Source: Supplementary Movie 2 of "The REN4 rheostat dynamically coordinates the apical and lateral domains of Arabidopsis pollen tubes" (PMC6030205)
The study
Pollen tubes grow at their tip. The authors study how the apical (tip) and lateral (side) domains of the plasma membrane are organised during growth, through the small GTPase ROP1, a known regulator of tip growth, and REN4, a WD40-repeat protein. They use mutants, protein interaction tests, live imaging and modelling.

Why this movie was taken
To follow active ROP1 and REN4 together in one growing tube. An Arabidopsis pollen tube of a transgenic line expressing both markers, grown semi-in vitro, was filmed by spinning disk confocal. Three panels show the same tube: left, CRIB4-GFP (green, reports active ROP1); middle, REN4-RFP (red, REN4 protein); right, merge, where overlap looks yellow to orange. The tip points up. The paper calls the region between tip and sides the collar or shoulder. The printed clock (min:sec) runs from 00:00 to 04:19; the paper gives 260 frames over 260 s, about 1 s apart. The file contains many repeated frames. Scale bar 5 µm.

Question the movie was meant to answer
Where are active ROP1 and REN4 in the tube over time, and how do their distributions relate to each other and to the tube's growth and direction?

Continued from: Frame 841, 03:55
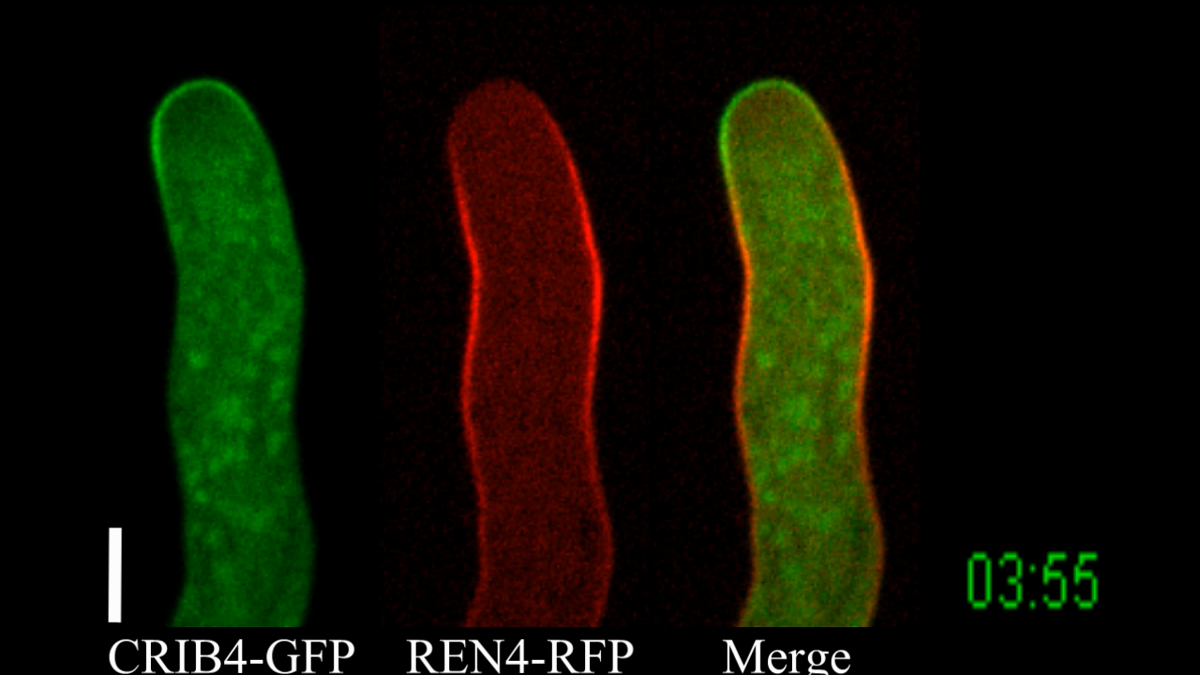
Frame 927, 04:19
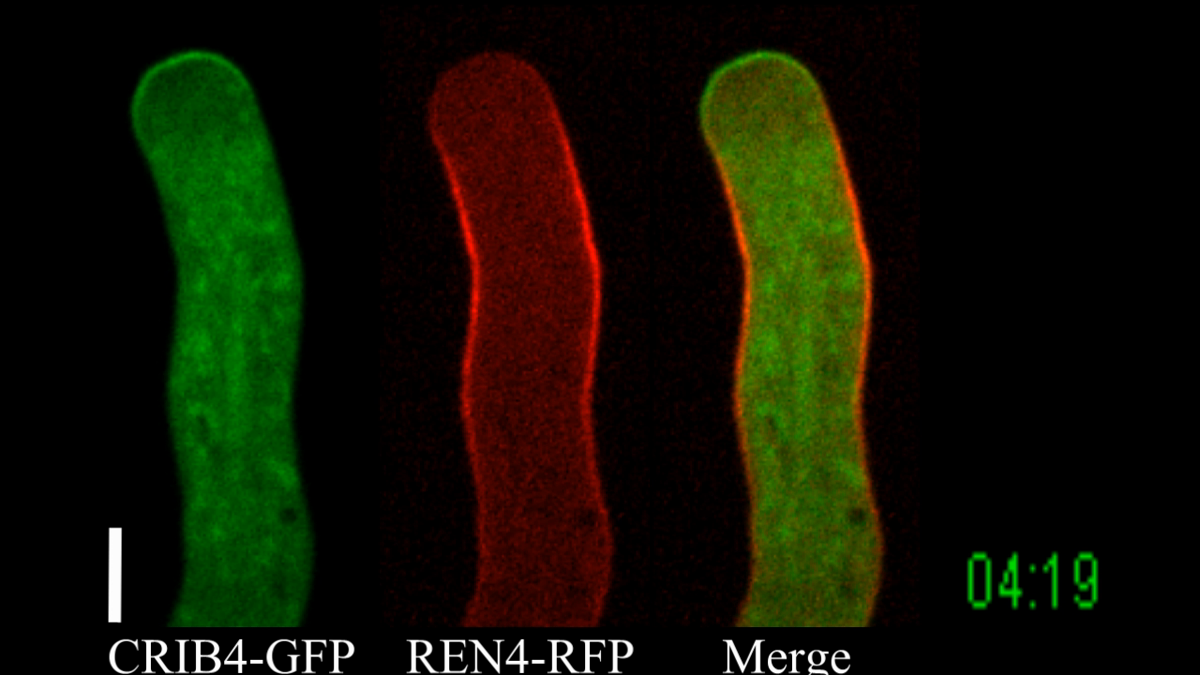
The tube has resumed fast growth and is turning sharply: its apex advances about 1.5 µm in 24 s, rising from about 3.5 to just over 4 µm/min. The dome swells toward the turning side, overhanging a deeper concavity. The CRIB4 cap on that shoulder was already strong at 03:55 and persists to about 04:03, then fades until the apex has almost no rim from 04:07 to 04:11, and returns by 04:19, mainly over the apex. The regular flares of the pause are gone. Concentrated ROP1 activity therefore preceded most of this burst and matched its direction, but need not stay maximal; new membrane may dilute it.

REN4 extends forward along the convex flank but lags behind the swollen shoulder, as in the earlier fast phase, and makes no visit to the apex. Unlike the strong flares of the pause, which brought REN4 with them and no burst, this cap coincides with a REN4-poor apex, so lifting lateral restraint might help; that is correlation only. The CRIB4-poor, REN4-relative-rich zone enlarges, probably with vesicle supply, while the shank cytoplasm forms lengthwise streaks, suggesting streaming aligned along actin cables.

Overall, active ROP1 marks the expanding tip and REN4 the flanks in fast growth; in the pause the two meet rhythmically at the apex.

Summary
A pollen tube grows by expanding its apex while its flanks hold their width. Here active ROP1 (CRIB4) marks the apical membrane and REN4 lines the flanks. The apex advanced about 11 µm in 04:19, unevenly. It grew at about 5 µm/min to 00:28 and near 7 to 00:48, with CRIB4 on the dome and the REN4 margin following about 5 µm behind. As growth eased, CRIB4 began to pulse at the apex and REN4 closed over it by 01:10. From about 01:25 to 03:22 the tube nearly stalled, then crept at about 1 µm/min or less. Throughout this pause both proteins flared together at the apex, first every 7–9 s, later every 10–15 s. Each CRIB4 flare reached the shoulders later, by 1–4 s, and left the apical cytoplasm CRIB4-poor 3–4 s after its peak. REN4's apical rim was strongest near 03:06 and 03:20. After 03:22 the flares shrank and quickened, REN4 cleared from the apex by 03:50, CRIB4 gathered on the turning-side shoulder, and the tube then sped up to about 4 µm/min and bent that way. A joint recruitment and delayed removal of ROP1 and REN4 would explain the rhythm, but the cause is not shown.

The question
Partly answered. In fast growth (00:00, 00:48, 04:19) active ROP1 is mainly apical and REN4 mainly lateral. In slow growth they are not exclusive: REN4 comes to the apex in phase with active ROP1 and leaves with it (01:18, 02:05, 03:07). CRIB4 intensity does not rise with speed; its strongest flares fall in the pause. REN4 reached the apex after growth had begun to slow, and cleared from it some seconds before the clear acceleration. CRIB4's bias matched the turn at 00:48 and around 03:55, but the opposite-side bias at 03:22 caused no redirection. The advance per flare is too small here to say whether each flare leads or follows growth. One tube without perturbation cannot show whether REN4 restrains ROP1 or merely accompanies slower growth.

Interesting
1. Stalling switches the tip into a rhythm. Both markers pulse at the apex with a period that lengthens from about 7 to 15 s and shortens again before growth resumes. The flank lining stays steady and the shoulders lag, so focus is an unlikely cause. Sure of the rhythm, unsure of the driver. In other work arrested Arabidopsis tubes show calcium spikes about every 17 s (PMC5853864), and REN4 binds active ROP1 and aids its clathrin-mediated endocytosis (PMC7582345). In another tube of this study REN4 also left the apex in fast growth and pulsed there, roughly every 8–9 s, as growth slowed. Test by filming CRIB4 with a calcium sensor at 1 s in wild type and ren4-1, and by blocking clathrin uptake.

2. Active ROP1 is stronger and broader in the pause (02:05, 02:52) than in fast growth (00:48, 04:10). Another wild-type tube of this study shows the same inverse relation. Slow expansion may let ROP1 accumulate, or wall yielding may be limiting. Fairly sure of the pattern, unsure of the cause. Test by cross-correlating CRIB4 with growth in many tubes, and by altering osmotic pressure or pectin stiffness.

3. The REN4 lining just behind the dome becomes brighter than that of the older shank, from about equal at 00:00 to nearly twice as bright by 03:22. The shank lining halves, but its cytoplasm does too, so bleaching probably explains that loss, while REN4 is replenished near the tip. REN4 may form a travelling subapical zone. Moderately sure. Test with bleach-corrected kymographs and FRAP at different distances from the tip.

